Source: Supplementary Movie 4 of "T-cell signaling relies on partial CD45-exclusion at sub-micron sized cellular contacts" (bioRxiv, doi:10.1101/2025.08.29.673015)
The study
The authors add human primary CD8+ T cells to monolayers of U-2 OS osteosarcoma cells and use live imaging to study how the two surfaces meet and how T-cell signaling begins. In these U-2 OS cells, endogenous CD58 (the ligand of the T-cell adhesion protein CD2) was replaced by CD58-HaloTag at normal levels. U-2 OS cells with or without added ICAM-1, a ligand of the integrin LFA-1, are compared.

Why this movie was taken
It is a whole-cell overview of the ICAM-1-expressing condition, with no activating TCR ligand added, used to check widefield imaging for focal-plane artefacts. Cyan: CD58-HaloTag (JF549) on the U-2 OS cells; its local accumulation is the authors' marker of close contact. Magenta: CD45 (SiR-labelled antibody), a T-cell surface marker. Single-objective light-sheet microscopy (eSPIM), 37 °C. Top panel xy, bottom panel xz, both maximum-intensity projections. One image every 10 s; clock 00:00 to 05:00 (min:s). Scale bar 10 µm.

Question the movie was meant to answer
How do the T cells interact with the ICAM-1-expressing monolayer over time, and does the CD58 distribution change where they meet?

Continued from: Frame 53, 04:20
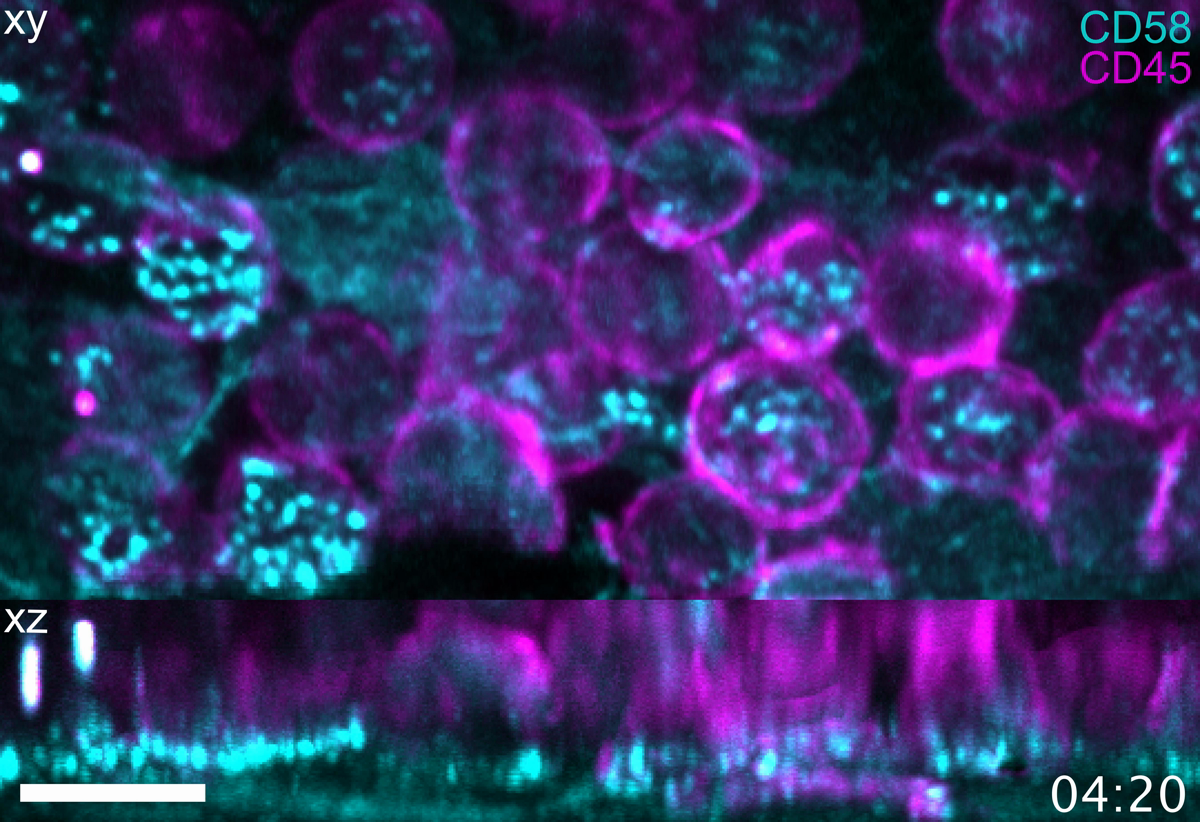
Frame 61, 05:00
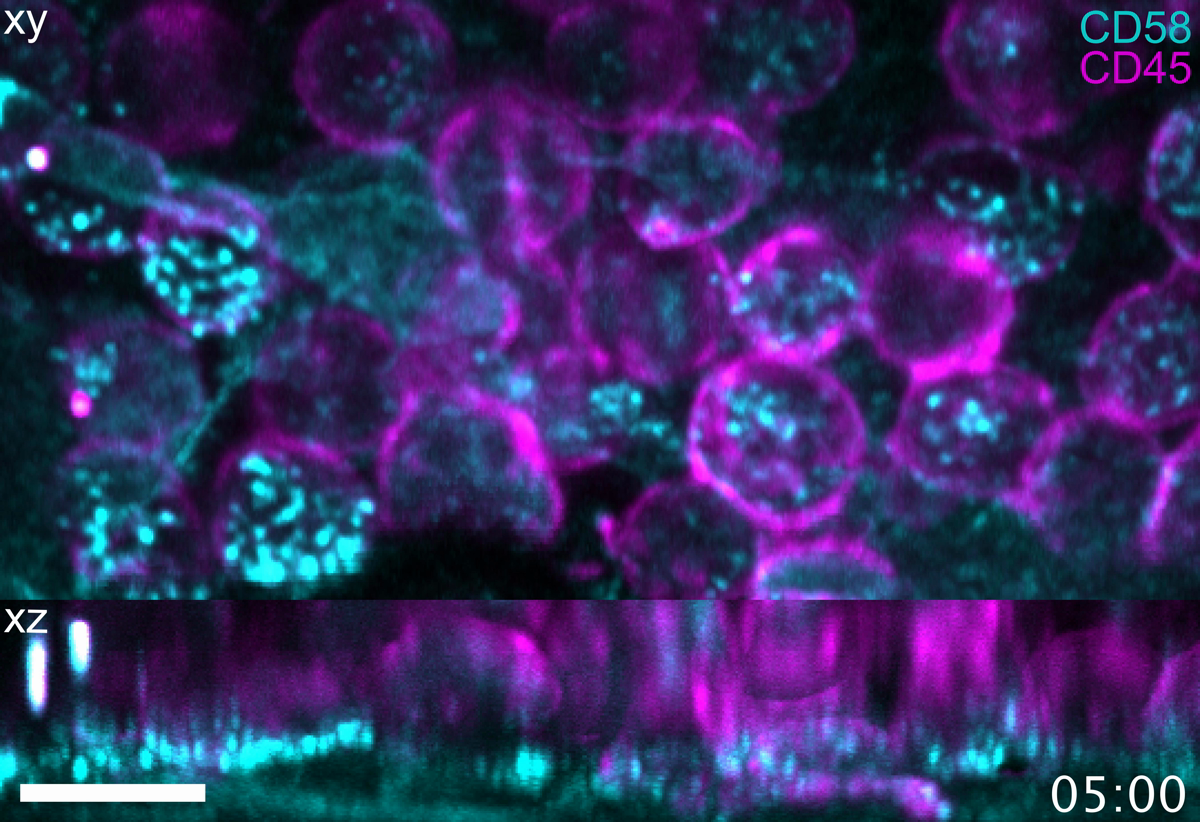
By five minutes the T cells keep their footprints while rearranging the contacts inside them, so the system looks dynamic rather than matured into one stable interface. In the strongly CD45-positive cell, CD58 spots stay concentrated in the upper half of the footprint, about three quarters of the clustered signal, and regroup toward its upper left. CD45-rich patches persist in the lower half, consistent with partial segregation of the two proteins. Allowing for the fading of CD58 across the field, its amount of clustered CD58 is nearly unchanged since 04:20.

The lower-left cell links rounded puncta into chains, and its lower-left-edge neighbour opens its CD58 ring into a scattered arc by 05:00. The upper-right cell spreads its row of puncta down its footprint, whereas the right-hand cell, which arrived during the movie, compacts a bar into a central group. Local actin flow and rapid CD2–CD58 exchange probably drive these opposite changes.

The small round cell above centre is stretched toward a pointed end and keeps a group of dim basal spots beside a CD45-rich patch. At least two strongly outlined cells still lack clear puncta: ICAM-1 without added TCR ligand permits clustered close contact but does not make every T cell in view form it.

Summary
CD8+ T cells form close contacts with U-2 OS cells by pressing the membranes together at many small sites, where CD2 probably traps mobile CD58. At 00:00 most T cells are round over diffuse CD58, and one strongly CD45-positive cell already has clusters. By 00:30 the left T cell has a dozen or more puncta, and by 01:10 about twenty. A T cell landing at lower left goes from one clear punctum at 00:40 to up to twenty at 01:10; another lands at lower right, spreads, tapers and gains a central group by 02:20. From 01:40 to 02:20 clusters thicken, link and partly separate. After 02:20 engaged cells mainly remodel: the strongly CD45-positive cell gathers clumps near its centre from 03:00 to 03:50, then shifts its spots to the upper half of its footprint by 04:20–05:00. U-2 OS CD58 fades to about half over the movie, probably mostly by bleaching, so late dimming of puncta is not by itself loss of contact. Engaged T cells mostly keep their positions, and CD2 bond turnover plus actin probably drives the remodelling. At least two round cells stay almost free of puncta; a wedge-shaped one does too, but lies mostly over a gap in the monolayer.

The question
T cells land, probe and, in many cases, build multifocal interfaces that persist but keep rearranging. CD58 distribution clearly changes where they meet: diffuse at 00:00, punctate at 01:10, dense arrays at 02:20, and bars, chains or groups at 03:40–05:00. Side views place the puncta at the T-cell base but at differing heights, so a single focal plane could blur or miss some. In the companion movie without ICAM-1, similarly crowded T cells make fewer CD58 spots (about 25–45 bright spots per field after 01:40, against 110–130 here), and one cell merges its spots into a large patch. That supports a role for ICAM-1 in making contacts numerous and separate, but it is one field each with unknown display scaling. On supported bilayers, CD2 rather than LFA-1 stabilised close contacts and ICAM-1 was excluded from them (PMC10036606), so ICAM-1 may act around the contacts rather than in them. The movie reports no TCR signaling, and projections cannot establish CD45 exclusion at individual contacts.

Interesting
1. From 01:20 a T cell entering at the lower edge has CD45 and CD58 puncta about 2 µm below the main contact level in side view; the CD45 signal there grows until about 03:30 and persists at 05:00. It may be lodged in a gap, as T cells in a hole in the ICAM-1-free movie also sit low, or pushing beneath or into a U-2 OS cell. Confidence is moderate that it lies deep, low that it is invasive. Single xz slices with a coverslip label and actin inhibition would test this.

2. The lower-left CD58 band already rises by roughly 0.6 µm toward the side facing the monolayer gap at 02:20, and by about 1.3 µm at 04:20–05:00. The T cell may be pulling a free edge of target membrane upward, or the U-2 OS cell may be bulging. Confidence is low to moderate. Traction measurements, a second membrane label and myosin inhibition could separate these.

3. Diffuse CD58-channel signal fills some T-cell domes above the monolayer (01:10, 03:40). The wedge-shaped cell shows it although about four-fifths of its footprint lies over the gap, so underlying U-2 OS membrane does not easily explain it; transferred CD58, dye uptake or autofluorescence could. Confidence in transfer is low. Dye-only and Halo-negative controls, then flow cytometry of recovered T cells, would test it.

